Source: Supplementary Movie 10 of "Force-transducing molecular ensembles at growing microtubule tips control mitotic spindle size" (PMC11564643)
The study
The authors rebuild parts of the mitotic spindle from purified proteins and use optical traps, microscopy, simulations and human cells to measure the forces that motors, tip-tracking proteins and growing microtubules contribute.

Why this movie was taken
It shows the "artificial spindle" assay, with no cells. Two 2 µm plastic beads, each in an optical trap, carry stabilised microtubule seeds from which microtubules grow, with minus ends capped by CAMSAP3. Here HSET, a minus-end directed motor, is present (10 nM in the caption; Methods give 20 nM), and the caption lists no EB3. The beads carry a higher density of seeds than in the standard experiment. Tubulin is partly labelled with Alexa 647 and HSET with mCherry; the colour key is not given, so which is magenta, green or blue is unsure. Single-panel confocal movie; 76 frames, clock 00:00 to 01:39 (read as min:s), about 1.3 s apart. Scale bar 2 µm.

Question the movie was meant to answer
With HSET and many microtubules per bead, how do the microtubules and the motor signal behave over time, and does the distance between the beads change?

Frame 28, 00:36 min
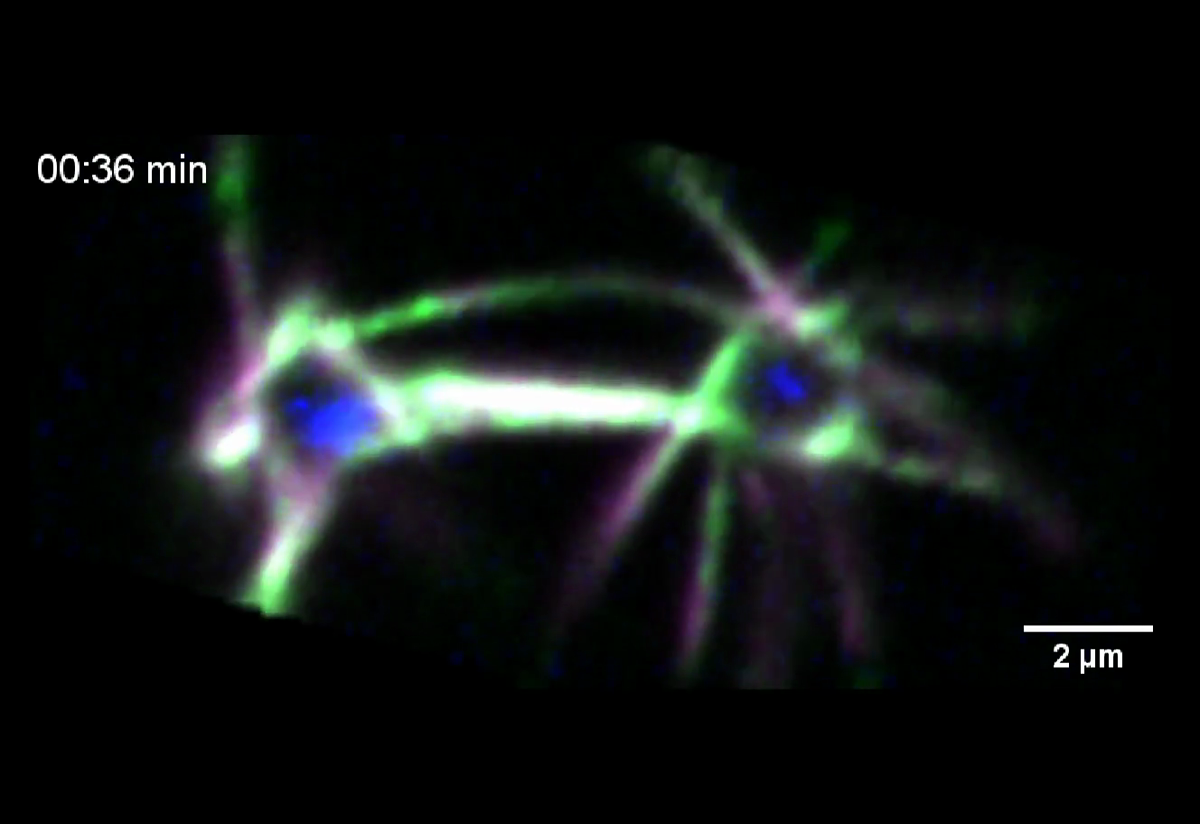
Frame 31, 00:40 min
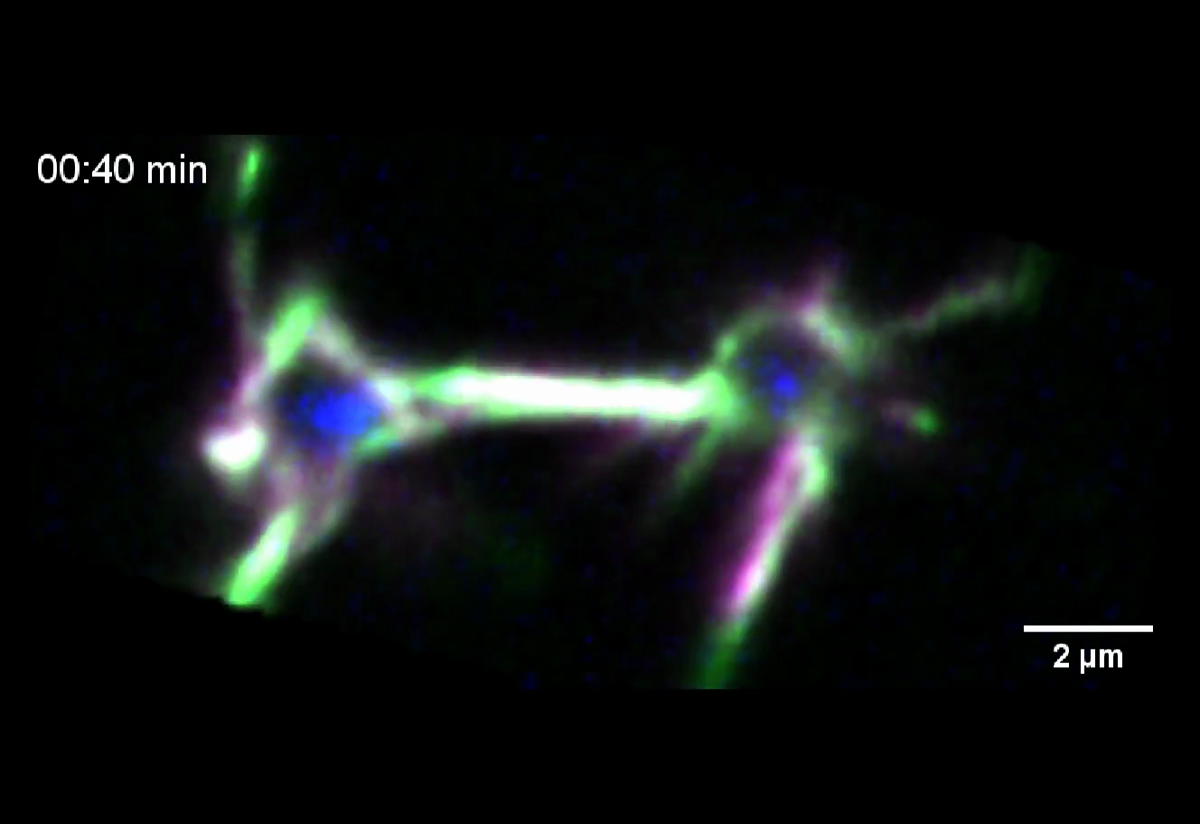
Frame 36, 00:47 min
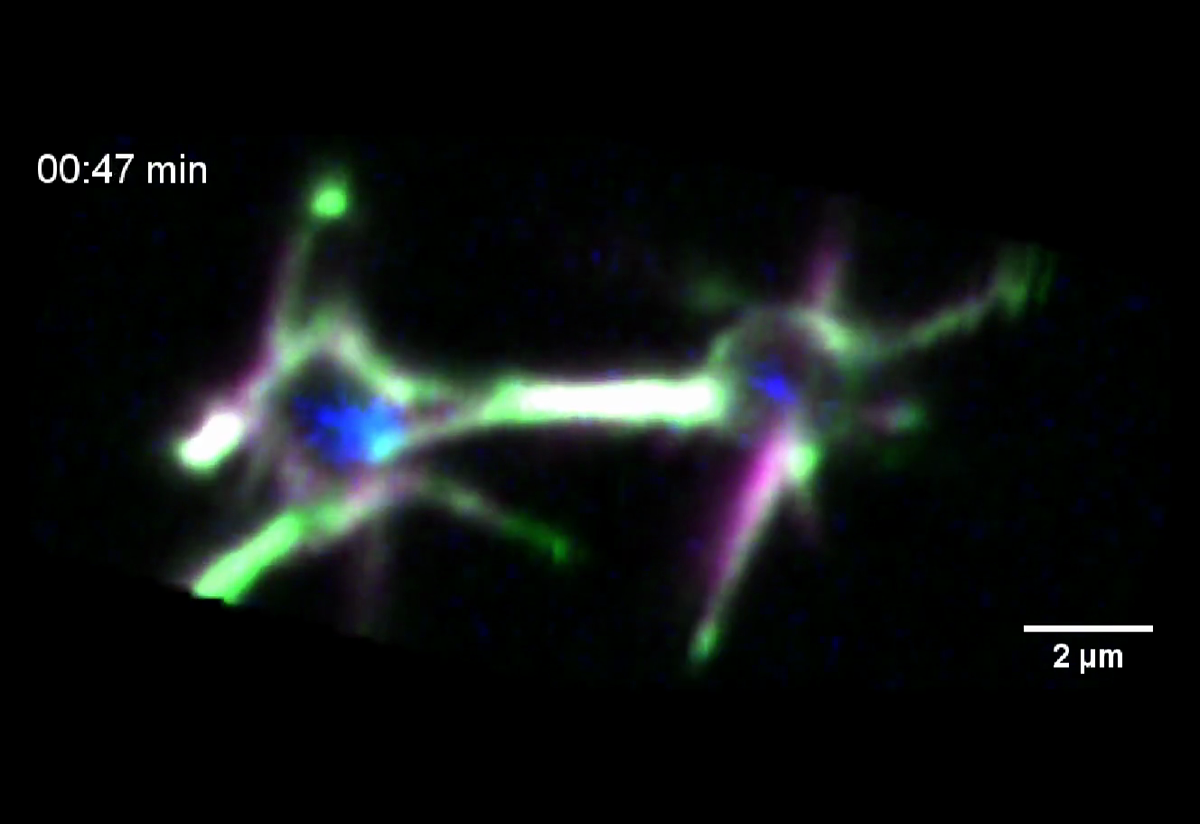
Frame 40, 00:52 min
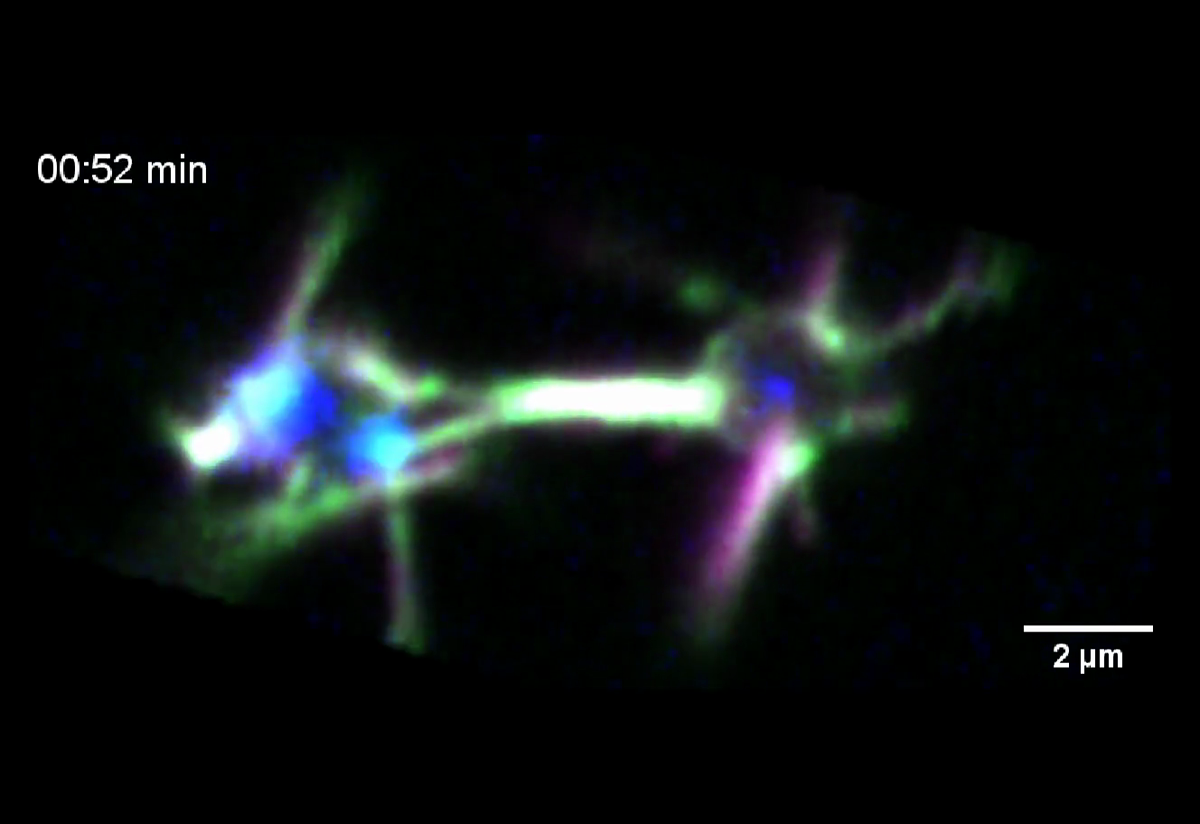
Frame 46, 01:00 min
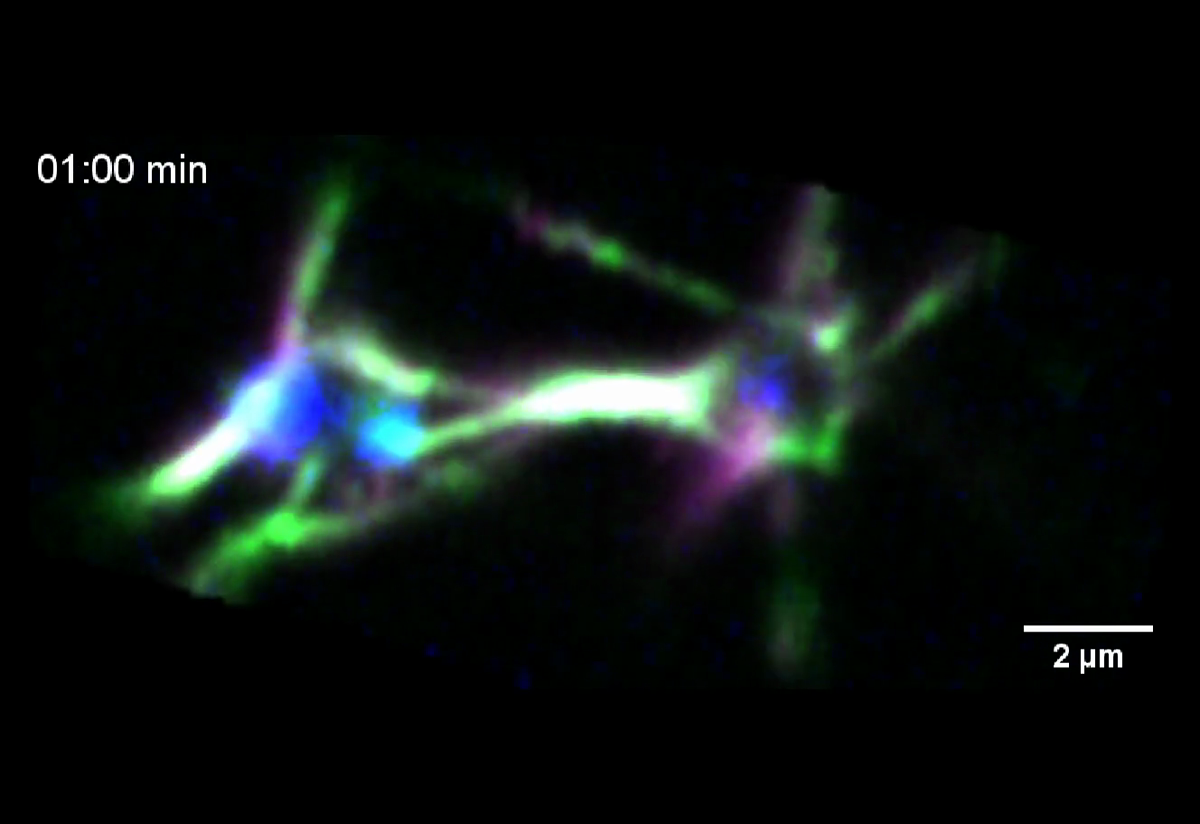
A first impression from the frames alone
The dense core shortens while the poles approach and lengthens after they separate, the opposite of a simple sliding overlap. Seen in frames: by eye against the scale bar, the bright core is about 5 µm at 00:33, 3.4-3.7 µm at 00:45-00:48 and about 2.7 µm at 01:05-01:13. It is then about 3.2 µm at 01:16 and 4.3-4.7 µm at 01:24-01:29. It retreats from the left bead, leaving up to about 2 µm of loose strands, while its right end stays on the right bead. Over the same period the spacing falls, then recovers. Established: if two anchored antiparallel bundles of fixed length slide together, their overlap should grow as the poles approach. Inference: the core is therefore not simply that overlap. It could be a right-pole bundle losing left-pole partners from its far end (shrinkage, unzipping or motors gathering toward the right pole's minus ends), so the load passes through a shrinking contact before the partial release at 01:15. Tilt and display saturation could change the apparent length.

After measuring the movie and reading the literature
Dense bridge core shortens as beads approach
In one recording, as a motor protein draws two microtubule-covered beads about 0.7 micrometres closer, the thick part of the bundle joining them shrinks by about one and a half micrometres instead of growing; why it shrinks was not tested.

First, what is missing. This is one episode in one dense HSET-only movie. Cause would need polarity or bleach marks, z-stacks, raw intensities and the force trace; none could be run. The one transport test available, tubulin arriving near the right pole, came out negative without bleaching correction.

What is seen: HSET walks toward minus ends held on each bead. If the bright bar between the beads were simply two fixed-length bundles sliding past each other, it should lengthen as they approach. Instead, from 00:33 to about 01:08 spacing falls 7.47 to 6.77 µm while the tubulin core falls 4.1 to 2.4 µm (2.6 with bleaching correction) and the HSET core 5.7 to 2.8 µm. Whole-field HSET dipped midway but had recovered when the core was shortest, so fading is not enough. The relation is not tight: the tubulin left edge stops at frame 36, the later loss is at the right, and the correlation (0.93-0.97, or 0.58 by steepest slope) joins slow trends.

Re-lengthening is unresolved. At a fixed level tubulin regains about 0.5 µm because its right end follows the bead; with bleaching correction it reaches 4.1 µm, and clipped HSET 4.5 µm or more. A dip separates the regained segment from the core, so it may be refilled loose strands.

The core lies between loose roots at the left bead and arms splayed round the right. Forks moving inward would shorten it. An HSET shoulder moves right at 50-90 nm/s, within the paper's HSET walking range, but tubulin gives no consistent speed. Shrinking right-pole tips remain possible: tubulin steps up 1.2-1.8 fold at the junction in frames 33-57, though not at frame 28. The lower left root is lost at about 01:13-01:15, and spacing recovers over several frames.

Shortening appears in 1 of 2 other bead movies, the HSET plus EB3 one, 4.0 to 3.1 µm with spacing unchanged. That supports shrinking cores but weakens any link to approach or tension. The other movie is too sparse.

The paper reports approach and sudden loss and, where I read, does not measure the core; Figs 2-5 images were not opened. HSET gathering microtubules into asters is known. I judge this a real, modest detail of a familiar process, cause untested.

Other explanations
1. Shrinkage of right-pole plus ends (0.2). For: tubulin summed across the band steps 1.24-1.8 fold from loose segment to core in f33-57. Against: no step at f28 (0.85); HSET step 0.97-1.46; slow for a catastrophe (established knowledge); does not explain the right fork. Clipping lowers the step; strands outside the band raise it.
2. Pure unzipping of left roots (0.15). For: left Y. Against: the tubulin step, if real, means filaments end there.
3. Focus or tilt (0.15). For: single plane, no z-stack, sharp scene changes at f24 and f57. Against: nearby loose strands stay sharp.
4. Bleaching or saturation (<0.05 for the shortening; about 0.4 for the lengthening, since a bleaching-corrected tubulin threshold still shows it).
5. Growing overlap of fixed-length anchored bundles: rejected for the bright core; a hidden true overlap is not excluded.
6. Blue/cyan particles at the left bead from about f38 may disturb the left trap or ring fit (fit score falls 1.15 to about 0.7). The right bead moves and recoils on its own trace.
These likelihoods overlap because causes can combine.

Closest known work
Nearest opened: PMC11564643 (source): same assay, approach and release. Left as new: only that the bright core shortens during approach in this one movie.
PMC6198040 (opened, keyword passages): HSET draws dynamic CAMSAP3-C-nucleated microtubules into asters or contracting networks; free networks, no trapped poles.
PMC6037785 (opened, keyword passages): HSET bundles or asters with soluble tubulin; no trapped poles.
PMC6533735 (opened, keyword passages): pivoting into antiparallel bundles in fission yeast; joining rather than coming apart.
PMC6200392, PMC7244531 (abstracts only): sliding with PRC1/Kif4A and with Ncd.
Braun 2017 (overlap length regulates kinesin-14 sliding): seen only as a citation, not read; the most relevant gap in my search.
All 7 searches: checks.

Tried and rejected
Right-bead ring fit drifted (score 0.4-0.8), replaced by the blue spot. Steepest-slope edge jumped to left strands. Transverse-span segmentation failed in green in many frames. Tubulin cross-correlation gave 78, 231 and 8 nm/s. Box sums did not show tubulin arriving at the right pole. Movie 1 kymograph had no usable core. My first version rejected tubulin re-lengthening and said HSET brightness did not fall; both were too strong and are corrected here.

